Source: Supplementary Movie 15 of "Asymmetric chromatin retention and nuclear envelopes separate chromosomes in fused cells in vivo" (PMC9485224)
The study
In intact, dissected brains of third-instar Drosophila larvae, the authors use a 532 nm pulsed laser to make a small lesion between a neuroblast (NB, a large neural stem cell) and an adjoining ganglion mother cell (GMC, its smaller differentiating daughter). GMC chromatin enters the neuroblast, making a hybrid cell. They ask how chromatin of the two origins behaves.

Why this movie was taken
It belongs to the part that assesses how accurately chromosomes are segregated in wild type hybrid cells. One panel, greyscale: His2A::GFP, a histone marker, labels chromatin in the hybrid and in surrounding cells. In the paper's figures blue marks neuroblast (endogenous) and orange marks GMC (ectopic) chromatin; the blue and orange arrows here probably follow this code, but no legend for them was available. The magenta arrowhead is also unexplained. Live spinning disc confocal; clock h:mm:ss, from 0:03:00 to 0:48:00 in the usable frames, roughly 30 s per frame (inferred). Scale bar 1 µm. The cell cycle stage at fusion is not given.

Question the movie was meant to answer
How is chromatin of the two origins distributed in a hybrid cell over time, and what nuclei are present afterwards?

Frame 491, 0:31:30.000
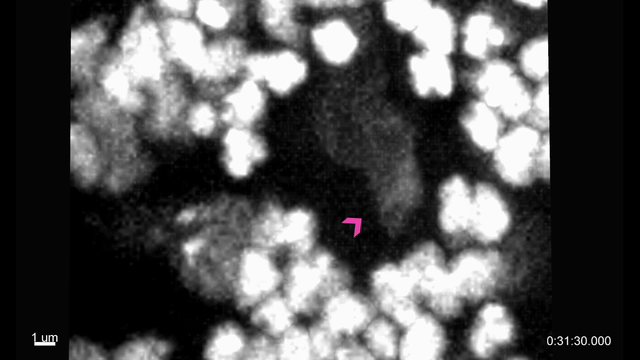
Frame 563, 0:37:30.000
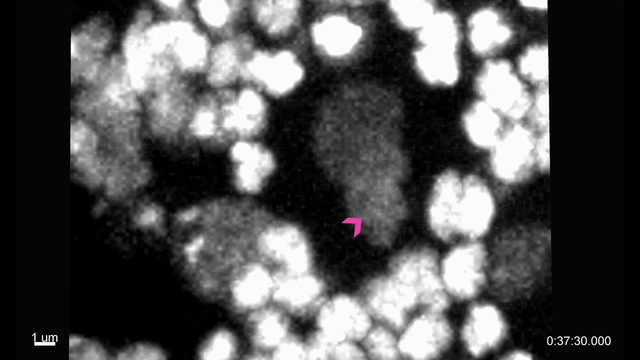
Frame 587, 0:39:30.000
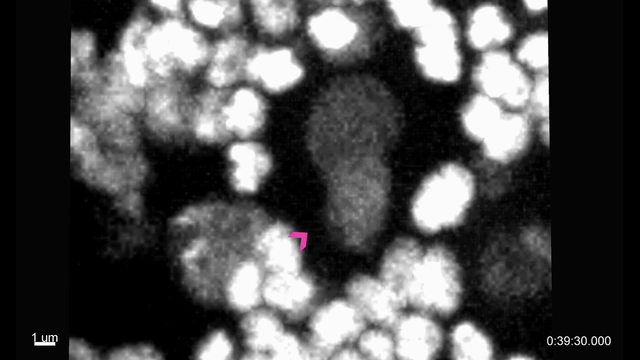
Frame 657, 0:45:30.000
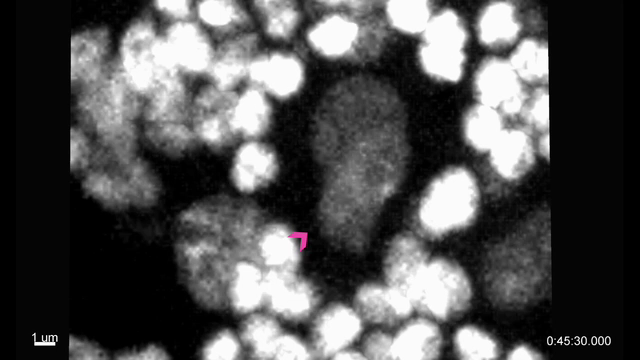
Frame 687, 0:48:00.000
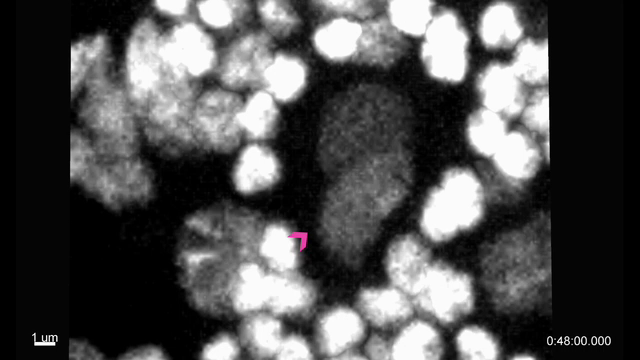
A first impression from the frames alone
Two chromatin densities keep a sharp border for more than half an hour after mitotic exit. Seen: a step in histone density of about 1.4-1.7-fold persists from 37:30 to 48:00 as a waist (39:30) or an oblique line (48:00), with no dark gap. At 42:30 it nearly disappears, then returns. Inference: either two closed nuclei are pressed together or overlap in depth, or one folded nucleus keeps two non-mixing chromatin territories. The second option would mean chromatin from a stem cell and from its daughter keep different packing within one nucleoplasm, so packing would depend on chromatin state more than on the shared environment.

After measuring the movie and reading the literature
Two touching nuclei, probably, in one fused cell
In one fused fly cell filmed after division, a fainter round part and a brighter oval part of the nuclear mass stay distinguishable to the end; the authors label this cell as having two nuclei, but the movie has no envelope marker to prove it.

What would decide this finding is missing: no envelope marker, no exchange test and no label of chromatin origin exists in this movie. Everything below rests on one cell.

A neuroblast fused with its daughter divides, and the daughter-cell chromatin separates badly. The fainter ectopic mass sits beside the bright neuroblast plate, trails in anaphase, and after a blank frame and a change of plane a tongue is seen attached to a round mass. Both swell. By 37:30 the body has a faint round part and a brighter oval part.

The two densities are real; 'sharp border' and '1.4-1.7-fold' are too strong. The ratio is 1.56 at frame 575, drops to 1.23 near 42:30 and returns to 1.57 at the end; only 3 of 11 frames measured from 575 on reach 1.4. In three frames the border is as crisp as the nuclear rim, in others a step fits no better than a slope. The two densities span about 31 minutes, but for ten of them the round part is too faint to trace.

Several results count against two closed nuclei. Signal bridges the round mass and the tongue in 12 of 12 early frames, and an outline notch coincides with the border in only 12 of 21 usable later frames. The neuroblast's single nucleus before mitosis gives density ratios just as large, in 8 of 8 frames. In favour, each lobe is more uniform than the pair in 3 of 3 frames, and the notch matches the border in 6 of 6 frames from 575 to 605. Touching envelopes would not be resolved here, so neither the bridge nor the missing gap settles it (inference).

Two touching nuclei remain the best reading, at about 75%, largely because the authors, who had the full data, call this cell a heterokaryon. Figure 7c appears to show the same cell with its border visible and Figure 7d counts four heterokaryons. A difference in density needs no special chromatin: in binucleate neuroblasts the larger nucleus has looser histone packing than the smaller one in the same cytoplasm, and the difference vanishes at equal size (PMC8491657). That this applies here is untested.

The shared-nucleus reading is not excluded, at about 12%. The paper's synkaryon has a brighter patch in one outline, and the lamin-labelled hybrid ends with one envelope-bound body. None of five movies opened can test repetition. What is new is only a density ratio over time in one cell; the picture and its label are already in the paper.

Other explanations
1. One nucleus, or two nuclei joined by an open neck, holding two chromatin territories (about 17%, including a late synkaryon forming). For: continuous signal between the masses in 12 of 12 early frames and no notch at the border in 9 of 21 later frames; contrast falls to 1.23 at 42:30; the paper's synkaryon shows a brighter patch in one smooth outline at 36:00; Movie 14's hybrid ends with one envelope-bound body. Against: contrast returns to 1.57 with a notch at the border at 687, and the authors' classification.
2. Two nuclei overlapping in depth. This may blur the border; it is a variant of the best explanation and cannot be tested without z-stacks.
3. Uneven chromatin, noise or display in an ordinary nucleus (about 5%). For: the pre-mitotic nucleus gives equal ratios in 8 of 8 frames. Against: that nucleus is patchy and round, not two uniform lobes.
4. Dense part is a neighbouring nucleus (about 3%). Neighbours are much brighter and the oval is followed from the tongue at 12:00; the link to anaphase crosses a blank frame and a plane change.

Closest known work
PMC9485224 (source, opened, selected passages): apparently the same cell and picture, classed as a heterokaryon; the density step is not measured in what I read.
Nearest other paper: PMC8491657 (opened, selected passages). Same: neuroblasts, two unequal nuclei in one cytoplasm with different His2A packing; lost when sizes are equal. Differs: sister nuclei after failed cytokinesis, not nuclei of different origin.
PMC7544505 (opened, selected passages): C. elegans paired nuclei; photoconverted histone shows parental genomes in adjacent nuclei when lamina persists. Differs: zygote, lamin mutant.
PMC8563290 and PMC6095493: search openings only, related themes.
Left as new: only the density ratio over time in one cell.

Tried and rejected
Intensity ratio as proof of two compartments: rejected; a single pre-mitotic nucleus gives 1.58-1.76 in 8 of 8 frames.
Border width to tell envelope from territory: rejected; fits run from 1.6 px to unresolvable and lane fits hit bounds.
Waist as constant marker of two nuclei: weakened; it matches the border in 12 of 21 usable frames.
Early gap as proof of separate bodies: failed; bridging signal in 12 of 12 frames. Straight-line profiles that showed a dip may cross cytoplasm beside the neck.
Ratios at 511-541: not used; at 511 and 527 the mask leaks visibly.
Movies 1, 3, 4, 7, 14 as replicates: none has the right marker, genotype and stage.

